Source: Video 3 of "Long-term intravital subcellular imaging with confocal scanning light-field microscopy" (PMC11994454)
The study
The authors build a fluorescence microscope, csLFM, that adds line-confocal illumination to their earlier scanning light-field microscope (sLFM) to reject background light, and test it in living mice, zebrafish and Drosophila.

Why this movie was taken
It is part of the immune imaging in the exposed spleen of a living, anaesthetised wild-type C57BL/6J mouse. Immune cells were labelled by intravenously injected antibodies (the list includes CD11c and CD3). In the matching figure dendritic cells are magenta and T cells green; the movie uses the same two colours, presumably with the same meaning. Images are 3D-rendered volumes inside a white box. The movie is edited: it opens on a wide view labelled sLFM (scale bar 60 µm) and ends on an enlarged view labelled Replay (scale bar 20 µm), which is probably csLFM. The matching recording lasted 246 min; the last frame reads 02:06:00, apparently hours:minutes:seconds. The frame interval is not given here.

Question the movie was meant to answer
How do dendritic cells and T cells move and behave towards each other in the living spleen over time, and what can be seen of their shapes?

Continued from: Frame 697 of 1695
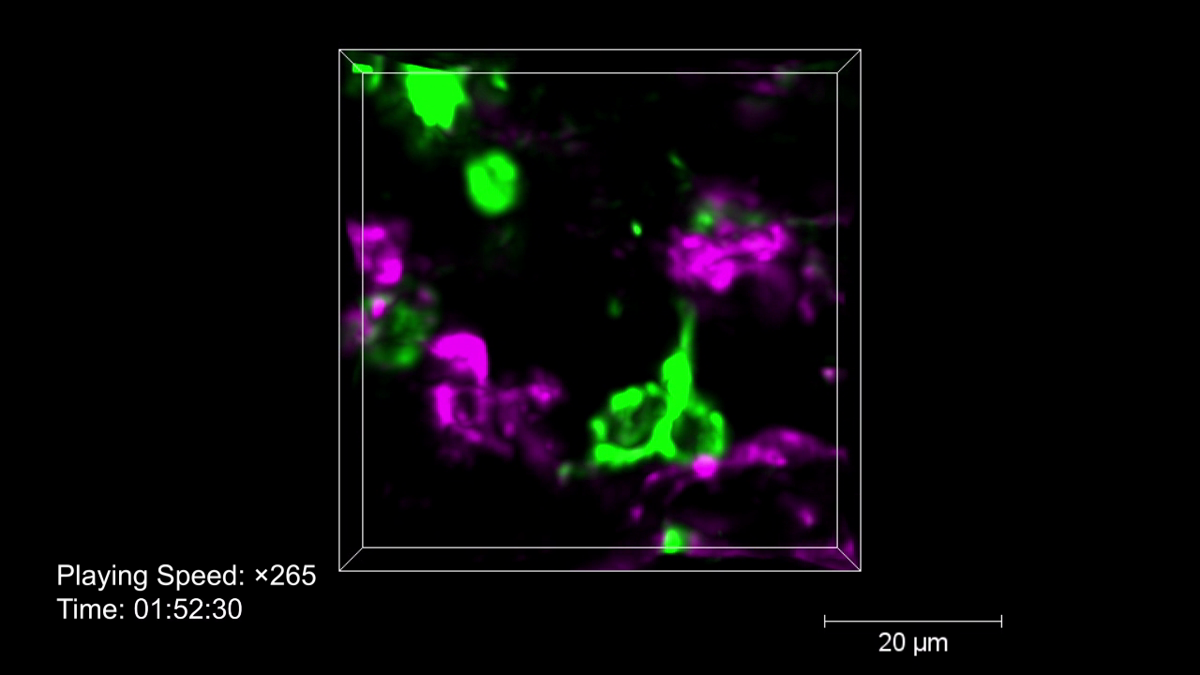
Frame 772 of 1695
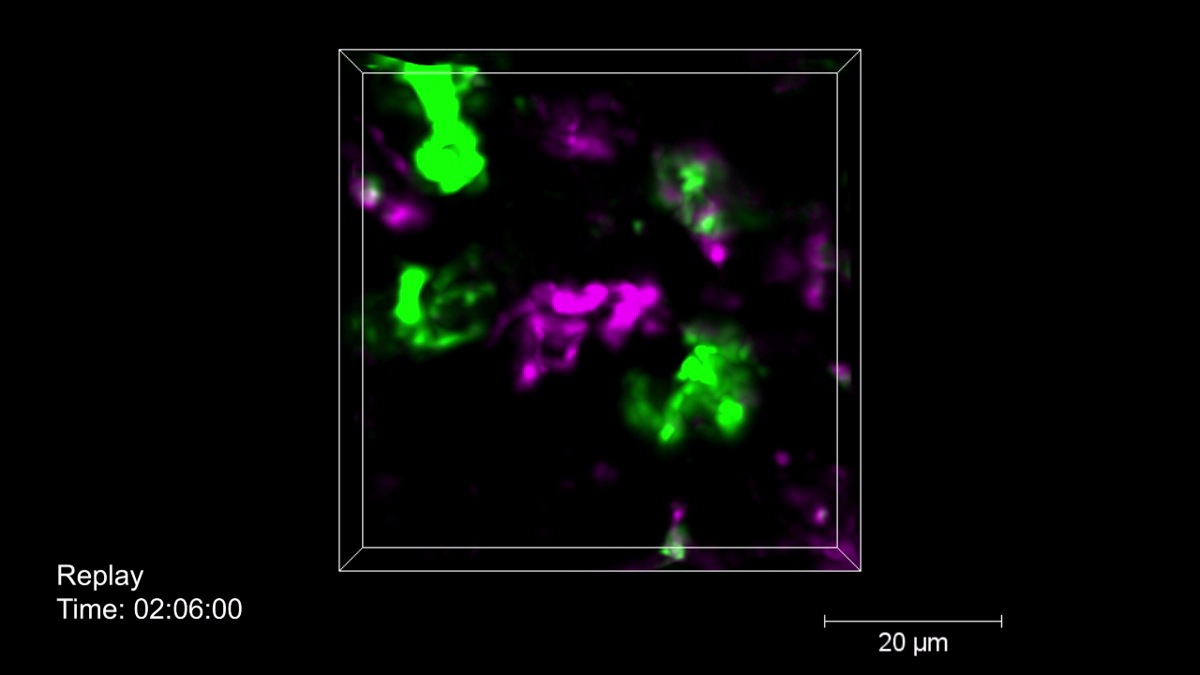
The second dendritic cell, in view nearby since about 70 min, takes up the encounter by moving toward the two T cells. It overlaps a neighbour carrying T-cell-channel label at 119.5 min, then pulls clear as its front advances about 11 µm in 2 min. The front gains about another 5 µm and touches or nearly touches the T-cell pair at about 124 min, when the cell is stretched to roughly 20 µm with a folded, sheet-like outline. It draws back a few µm by 126 min, so the contact again looks like brief probing. Actin protrusion at the front and actomyosin contraction behind probably drive this. In earlier work, CD11c-reporter cells of the subcapsular red pulp were largely non-motile while extending and retracting dendrites (PMC3063765), so a moving cell body is notable.

The T cells have not fully separated from the first dendritic cell: at 117 min T-cell label again spans about 23 µm back to it, then condenses by 119.5 min into a bright body beside a hollow one. Re-extension argues for active protrusion as well as passive retraction fibres. The first dendritic cell's label shrinks to a small patch, through collapse or movement in depth. The upper T cell also rejoins its neighbour, first touching near 114 min and later through a thick bridge.

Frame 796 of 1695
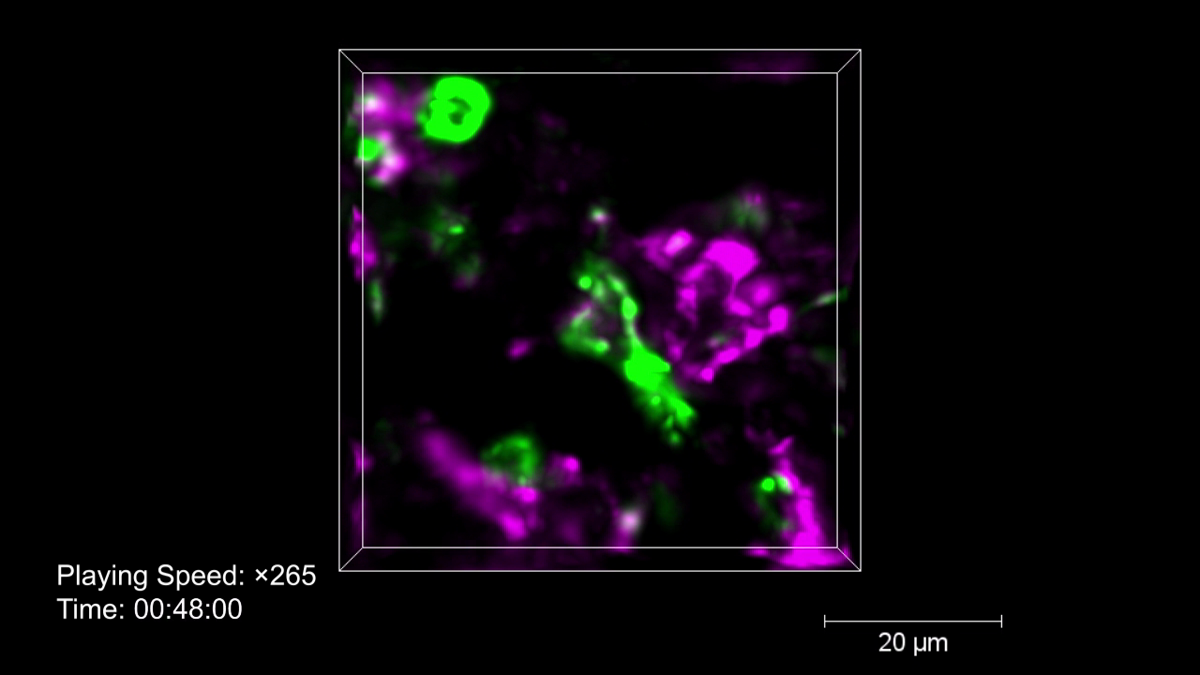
Nothing new happens in the tissue here: the clock jumps back from 126 to 48 min as the sequence restarts, so the T cell's return to its stretched form and the upper T cell's rounding are not recovery.

The restart does allow a start-to-end comparison. If the central T cell is the same one throughout, its dense label ends about 6 µm from where it began after 78 min, or about 8–10 µm once the tissue shift at 86 min is subtracted, despite extending up to 20 µm in between. That much reshaping for so little net travel fits confined probing better than directed migration, although any slower tissue drift would still limit the measurement. The beaded neck and forked, hollow part already exist at 48 min, so the movie does not show how they first formed.

At 48 min the dendritic cell already carries faint T-cell-channel patches inside it and at its upper edge. This weakens my suggestion that the flank patches at 85 min were newly acquired membrane; earlier antibody uptake or overlap in depth fits as well.

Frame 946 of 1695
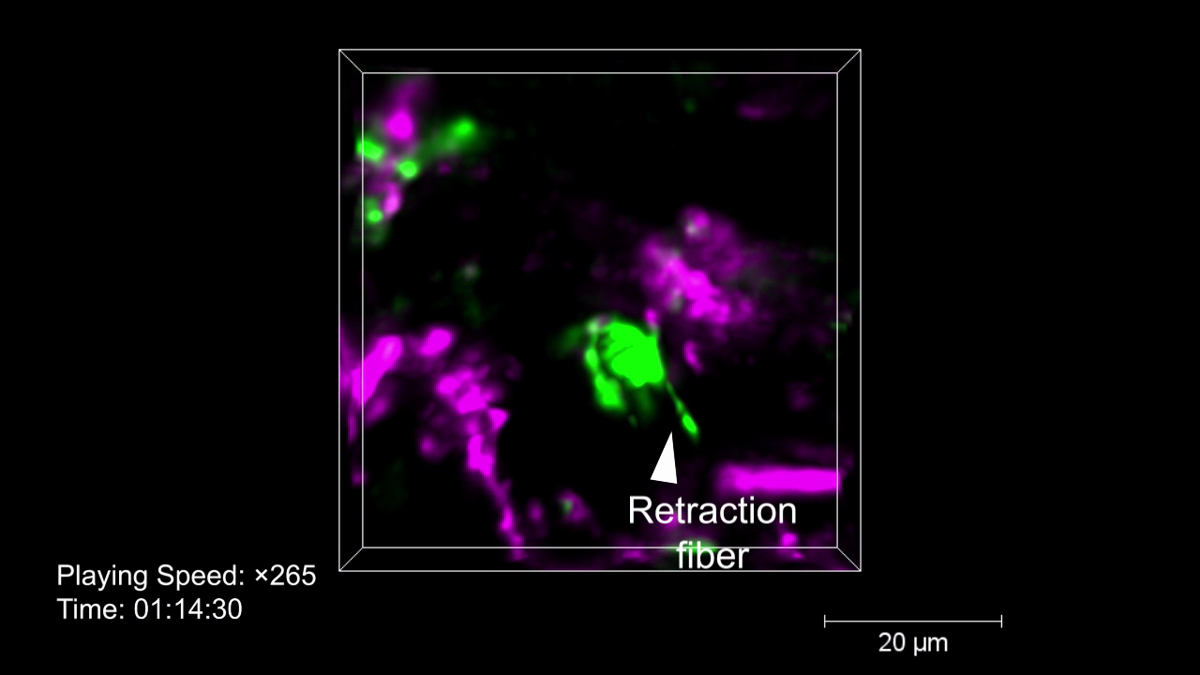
This is the same episode replayed, so it adds detail on how the threads form. The first T-cell thread behaves like an anchored fibre. When the cell body spreads back over it at about 66 min the thread is mostly hidden, but as the body rounds it reappears by 67–70 min as a thin strand to the same tip position, so the anchor outlasts the cell's changes of shape. By 74.5 min that thread is gone.

Meanwhile T-cell label that reached a lower bead at 70.5 min condenses upward, leaving the opposite thread ending within about 1 µm of that bead, with a fainter parallel strand beside it at 72.5 min. Withdrawal of the cell edge, probably by actomyosin contraction against held adhesions, explains this second thread better than new outgrowth.

The strand marked beside the dendritic cell from about 57 to 66 min is already present as mixed label by 50 min. A T-cell spur runs into it as a continuous thread at 56–57 min and has parted from it by 57.5 min, leaving a curved free end. Dendritic-cell label overlaps it by 61 min. Its owner remains uncertain, but brief continuity with the T cell makes a T-cell contribution likely.

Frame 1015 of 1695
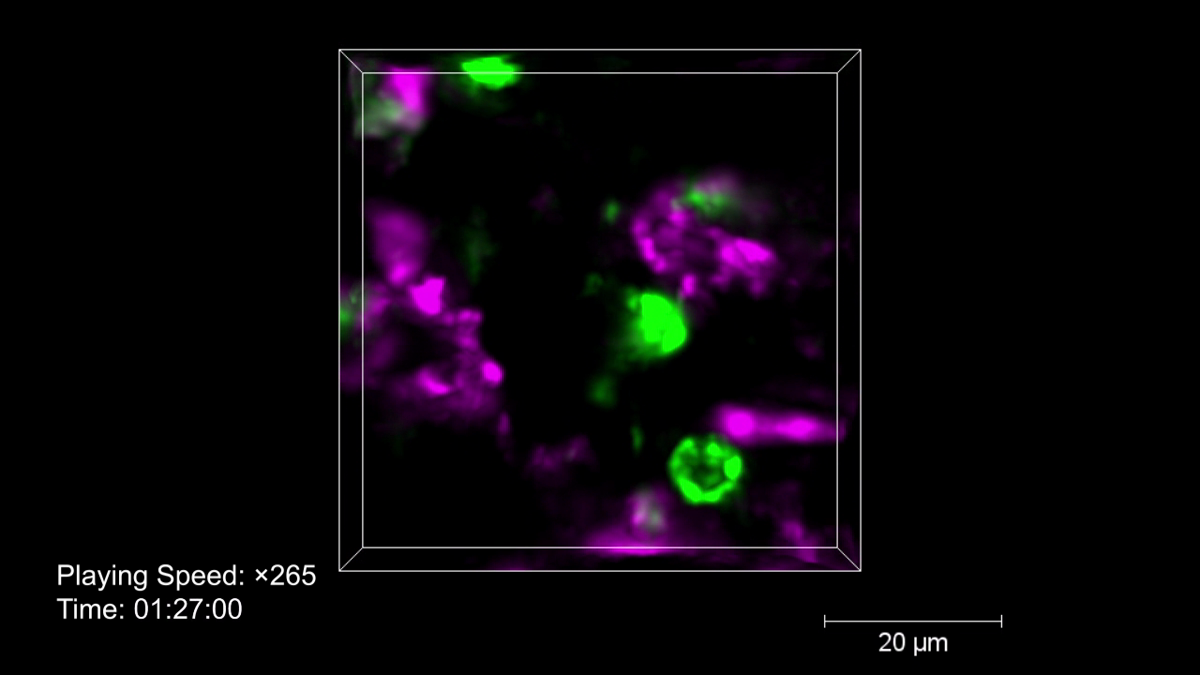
The T cell loses its anchored thread, then spreads over the same ground and compacts again, which fits repeated probing rather than departure. At 76.5 min the tip lies about 3 µm further back as the body condenses, and the base fades by 77 min, probably because adhesions released and tension pulled it in, although the thread may have broken or left the imaged depth. The second strand already shows as a bead beside the first at 76.5 min, so two threads shared this edge. By 81 min a folded, partly hollow portion fills the area, and by 87 min the dense body is 6–7 µm across, with only faint separated patches beyond it.

The dendritic cell draws back, then returns with a spur at or near the T cell. Its mixed-label patch stays on its upper margin throughout, consistent with carried antibody or an attached cell. A ringed T cell, glimpsed at the lower edge since about 68 min, comes fully into view between 83 and 86 min. Most of that step is the 6 µm tissue shift; before it the ring had moved only 1–2 µm, so its own travel is small.

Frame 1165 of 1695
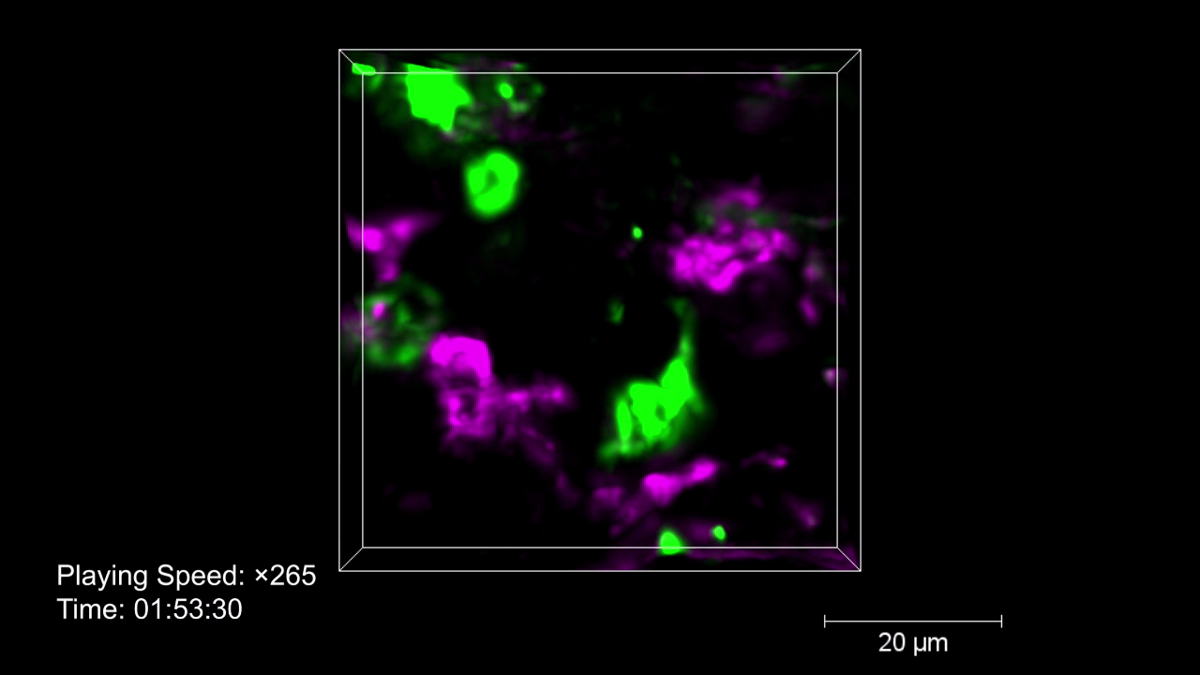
The replay shows that the central T cell leaves the dendritic cell in repeated reaches rather than one pull. After touching or nearly touching it at 91 min, the T cell becomes hollow. At 98–99 min a thread beginning at the lower T cell's edge runs up to meet it, through the place where beads have sat since 86 min, and the cell then spreads a veil-like extension about 15 µm toward the lower T cell by 100 min. It has withdrawn by 104.5 min, leaving a gap of about 4 µm, yet a double-stranded neck bridges the pair at 109 min. Actin protrusion probably makes each broad reach, perhaps along the older fibre, and actomyosin shortens it; the final strand toward the dendritic cell still fits a rear-held retraction fibre.

Between 109 and 111 min the lower T cell shifts about 4 µm toward the central one, and by 113.5 min its hollow profile has dimmed and its former place is empty. It probably moved up to join, though movement out of the imaged depth would look similar.

The dendritic cell's mixed-label margin draws into a beaded strand by 104.5 min and largely fades by 113.5 min. A nearby T-cell-channel punctum stays within about 2 µm from 96 min as the dendritic cell's edge withdraws, possibly shed membrane or antibody debris.

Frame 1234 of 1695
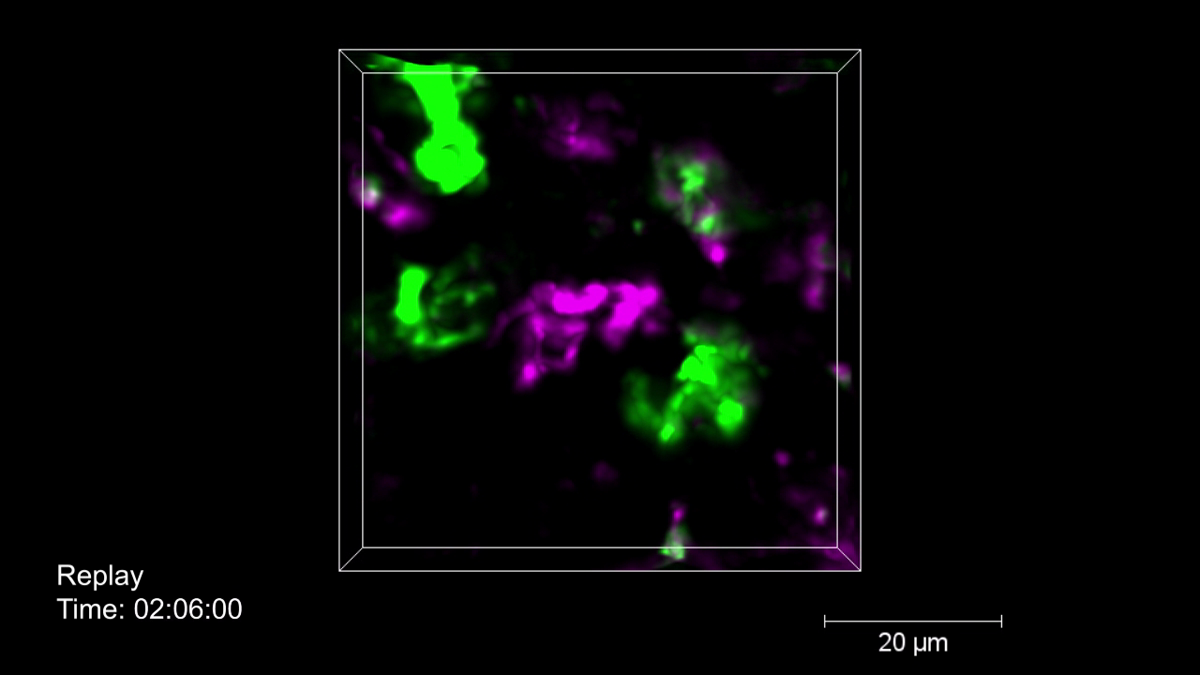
The replay shows the second dendritic cell redirecting before it advances. From 113.5 to 119.5 min it keeps a faint branched process pointing below the T-cell pair while its body overlaps the T-cell-labelled neighbour. That process is gone by 121.5 min, when the front has advanced about 11 µm and the rear has followed by roughly 6 µm. Both edges move on further until the front reaches the T-cell pair at about 124 min, so the cell body travels as well as stretches. Probably actin protrusion came to dominate on one side while the competing process was withdrawn, although the process may have left the imaged depth. A nearby punctum moves less than 1 µm throughout, so tissue drift does not explain the advance.

The neighbour keeps its place and net-like outline as the dendritic cell clears it, making a separate cell more likely than label taken up by the dendritic cell.

The fading of the first dendritic cell's mixed-label margin was not lasting: T-cell label is strong there again by about 116 min and persists as dendritic label shrinks, favouring an adjoining cell moving in depth.

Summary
In the spleen, dendritic cells display peptides on MHC molecules, and T cells crawl among them and scan with their receptors. The opening wide views show both populations intermingled at one held moment. They reveal T-cell membrane rings, folded dendritic-cell rims and a few thin processes, but nothing about motility.

The close view, from 48 to 126 min, shows one T cell beside a dendritic cell. From about 51 to 71 min the T cell keeps the tip of a beaded thread within about 3 µm of one place. Its body meanwhile moves about 10–14 µm away, returns, and withdraws again. A second thread forms on the other side by 74 min and is lost by about 78 min. The dendritic cell draws away by 76–78 min and returns. The T cell touches or nearly touches it at 90–91 min, then reaches 15–20 µm toward a lower T cell by about 100 min, meeting it, parting and rejoining by 109 min. That lower cell probably moves up to join it. A second dendritic cell, nearby since about 70 min, advances about 11 µm between 119.5 and 121.5 min, reaches the pair at about 124 min and backs off by 126 min.

Probably actin protrusion makes the reaches, and actomyosin contraction against held adhesions leaves the threads.

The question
Partly. Dendritic cells and T cells probe each other repeatedly, changing shape greatly while travelling little. The central T cell ends about 6 µm from its start, or 8–10 µm after allowing for the tissue shift at 86 min, if it is one cell throughout (frames 334–772, replayed in 796–1234). Such confinement need not reflect dendritic-cell holding, because lymphocytes in splenic red pulp are mostly sessile in other work (PMC13721799). T cells range from 7–8 µm rings to stretched, forked bodies over 20 µm long, and dendritic cells range from folded or ringed to sheet-like (frames 547, 796, 1234). The anchored threads (frames 352–484) and the strand pointing back to the dendritic cell (frame 697) support retraction fibres, but some broad extensions look like active protrusions. Molecular contact, antigen recognition and signalling are not shown, and one small region cannot represent the spleen. Tissue shift, movement in depth and a possible second adjoining T cell limit tracking.

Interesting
First, T cells also engage each other: the upper T cell detaches from a neighbour and rejoins it through a thick bridge, and the central and lower T cells come together. This could mean information exchange or adhesion caused by the label, since anti-CD3 can bridge neighbouring T cells in culture (PMC11392757). The proximity is clear; its meaning is uncertain. Comparing genetically labelled T cells with and without anti-CD3, or with monovalent Fab fragments, would test it.

Second, the second dendritic cell appears to lose one process before advancing on another side, consistent with competition between fronts. Its travel is notable because subcapsular red-pulp CD11c-reporter cells were largely non-motile in earlier imaging (PMC3063765). I am fairly confident of the advance, because a nearby punctum barely moves, but less sure of the order, since the process may have left the imaged depth. An actin reporter imaged faster, with Arp2/3 or myosin inhibition, would test it.

Third, beads may mark old fibres: some stay between the two T cells from 86 to 98 min, and the next thread passes through the same place. Other structures carry both labels, and a T-cell-channel punctum stays put as a dendritic-cell edge withdraws. These could be anchored membrane, migrasome-like fragments, antibody uptake or separate cells. My confidence is low. Lineage-specific membrane reporters, Fc-receptor blockade and isotype controls would separate these.

